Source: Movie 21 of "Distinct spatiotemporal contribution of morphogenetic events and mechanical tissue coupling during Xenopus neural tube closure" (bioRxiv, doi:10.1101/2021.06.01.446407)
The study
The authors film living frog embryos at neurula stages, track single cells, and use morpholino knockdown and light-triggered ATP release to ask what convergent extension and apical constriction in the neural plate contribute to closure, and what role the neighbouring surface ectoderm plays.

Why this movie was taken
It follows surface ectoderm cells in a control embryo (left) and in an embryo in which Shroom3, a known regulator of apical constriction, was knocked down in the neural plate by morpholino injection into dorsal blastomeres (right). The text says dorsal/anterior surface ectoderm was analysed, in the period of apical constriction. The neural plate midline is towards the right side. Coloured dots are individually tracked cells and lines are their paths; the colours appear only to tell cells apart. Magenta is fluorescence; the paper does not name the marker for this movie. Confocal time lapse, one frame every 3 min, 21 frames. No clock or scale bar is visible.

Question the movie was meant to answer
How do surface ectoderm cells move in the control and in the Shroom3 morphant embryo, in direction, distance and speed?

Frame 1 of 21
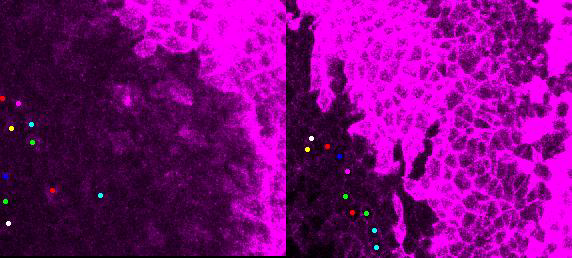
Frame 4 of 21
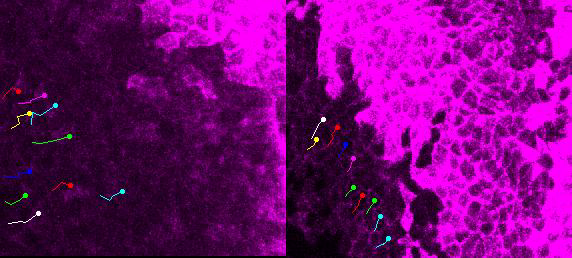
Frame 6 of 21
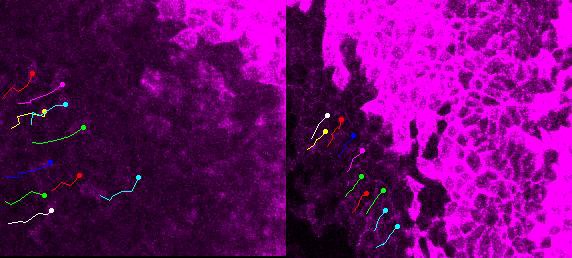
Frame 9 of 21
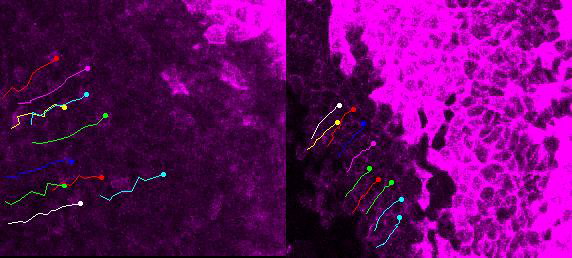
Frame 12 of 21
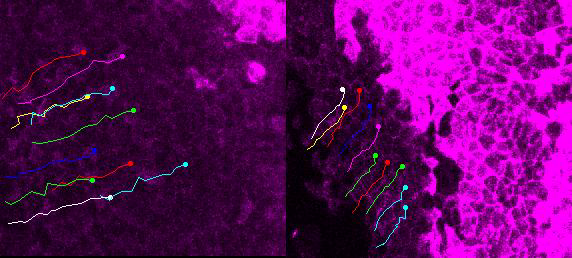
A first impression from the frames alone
Control ectoderm stretches along the body axis, at right angles to its motion, with no mediolateral stretch among tracked cells. Seen: the ten control cells make similar medial displacements over the hour, and the laterally starting cells advance slightly more than the two that start most medially. Mediolateral spread falls slightly while the head-to-tail spread grows by about a third, so the projected area of the group probably increases. Inference: simple towing from the medial edge would be expected to stretch the sheet mediolaterally, with medial cells leading. The pattern could instead mean that the ectoderm spreads or is pushed from the lateral side, that deep cells intercalate and add area, or that it is pulled along a border that is itself lengthening. The tissue nearer the labelled edge did stretch between 15 and 33 min (earlier note), so strain may change sign from the border to the lateral sheet. Rotation or surface curvature could mimic part of this.

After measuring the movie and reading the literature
Embryo skin stretches lengthwise while moving sideways
As the frog neural tube closes, trunk-level skin beside it slides toward the midline but stretches mainly head-to-tail, by roughly a fifth to a third in an hour, whereas head-level skin in the one embryo mapped did not.

What cannot be settled: strain on the true curved surface, response to cuts, and which tissue drives the stretch. The one genetic test available is mixed.

Surface ectoderm must cover a growing area as the neural folds meet. If the plate simply pulled it medially, one might expect stretch along that pull. The first reader noticed that ten tracked control cells spread along the body axis instead.

That part holds. The ten cells lengthen head-to-tail by 1.30 (95% 1.15-1.38), gradually, in 10 of 10 leave-one-out fits. Dense correlation ignoring the dots gives 1.24 in the lateral half. The other part, no mediolateral stretch, cannot be established from ten cells (0.86-1.48), and dense correlation finds 1.12 laterally and 0.86 medially.

Other control movies agree on average, 3 of 3. Movie 15 stretches 1.31 along AP and about 1.0 across it, though its lateral half is nearly isotropic. About fifty tracked cells per panel in Movie 16 give AP 1.23 before and 1.16 after apical constriction; allowing for embryo shape keeps AP stretch and leaves ML at 0.88-1.00. After constriction, uncorrected stretch along and across the motion is equal (1.13, 1.12). Movie 20 agrees in 2 of 3 lateral bands.

Movie 16 shows where it happens. Lateral to the plate, AP exceeds ML stretch in 5 of 5 caudal bands but 1 of 6 head-level bands; after constriction two head-level bands stretch mediolaterally instead. At caudal levels AP stretch runs from plate into ectoderm; the plate narrows, the ectoderm hardly does. The claim is therefore limited to trunk-level ectoderm. Movie 21 is described as dorsal/anterior, and its level could not be matched.

The favoured reading, inferred, is that ectoderm is lengthened with the extending axis. In Vangl2 morphants AP stretch is clearly lost in 1 of 3 panels, reduced or partial in another, and present in the third. It also persists after the paper says convergent extension has ended. Added cells may supply part of the area; segmentation is too rough to say. Of the first reader's alternatives, the lengthening border fits best; a lateral push is unsupported; towing is not excluded.

The preprint reports area growth without direction and plots fanning arrows. The published version, the nearest paper opened, ascribes stretch to mediolateral movement. What is left as new is the direction of trunk ectoderm strain. I found no published value; older amphibian maps were not checked.

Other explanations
1. Curvature, projection or rotation artefact as main cause: 12%. For: no true depth; main movie and Movie 20 uncorrected; Movie 20 shows large shear. Against: ellipsoid correction of Movie 16 keeps AP at 1.27-1.30 and 1.18-1.21 with ML 0.88-0.92 and 0.94-1.00; zoomed Movie 15 shows the same.
2. Push or active spreading from the lateral side: 10%. For: nothing specific; it is compatible with medial flow. Against: does not predict AP stretch shared by plate and ectoderm at caudal but not head level; the paper reports deep cells neither migrate on fibronectin nor overtake superficial cells. No cuts.
3. Added cells (deep-cell insertion, division) as driver: 13%, though a contribution is plausible. In one tracked Movie 15 patch, area rose about 40%, counted cells roughly 10-20%, mean cell area roughly 25%, log aspect ratio about 0.1 against about 0.26 expected if cells deformed with the tissue. 33-59 automatically segmented cells, so suggestive only.
4. Mainly ML stretch by the folding plate, as the published paper says: 5% for trunk ectoderm. At head level two of three post-constriction bands do show it (ML 1.20, 1.25), so it may hold there.
5. Chance choice of ten cells: excluded for AP stretch, not for the ML claim in this movie.

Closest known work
Nearest: PMC9340557 (opened, passages), published version of the source. Same: passive ectoderm, growing cell area, extending caudal plate. Differs: attributes stretch to mediolateral movement. Left as new: the direction of tissue strain in trunk-level ectoderm, its continuity with plate extension, and its absence at head level in Movie 16. 
PMC10618430 (opened, passages): mouse midline surface ectoderm cells over the recently closed tube are rostrocaudally elongated, not through tension anisotropy. Same axis; differs in species, place and measure (cell shape, not tissue strain). 
PMC10177618 (opened, passages): axolotl axis elongation; grafted epidermis appears to stay at its axial level later on. No neurula strain. 
Search hits not opened: PMC9868421, PMC5106510, PMC10733383, PMC6115189. 
Classical amphibian maps (Jacobson and Gordon 1976) not checked; they could contain equivalent epidermal strain.

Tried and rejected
Lateral cells outrunning medial cells: within noise. No ML stretch from ten dots: not determinable. Foreshortening as source of AP stretch: rejected for Movie 16 only. AP strain stored as cell elongation: Movie 15 whole-field log aspect fell from +0.085 to -0.012 (different cells enter the field), and a tracked patch rose only slightly. Head-level generality: rejected, 1 of 6 bands, and head-level tracks gave AP 1.02 before and 1.10 after constriction (n=15, 17). Vangl2 as decisive test: rejected, 1 of 3 panels clear; Movie 6 caudal-most bands range 0.54-0.88 in Vangl2 and 1.20-1.58 in control but lie near the embryo edge. First Movie 20 PIV run returned no output and was rerun coarser. Movie 15 step 19 is a bad fit (rms 7.2), excluded from regional sums. Movie 10 (Shroom3) shows caudal tissue at AP 1.34-1.39, so low AP stretch in the Movie 21 morphant cannot be assigned to Shroom3 loss.

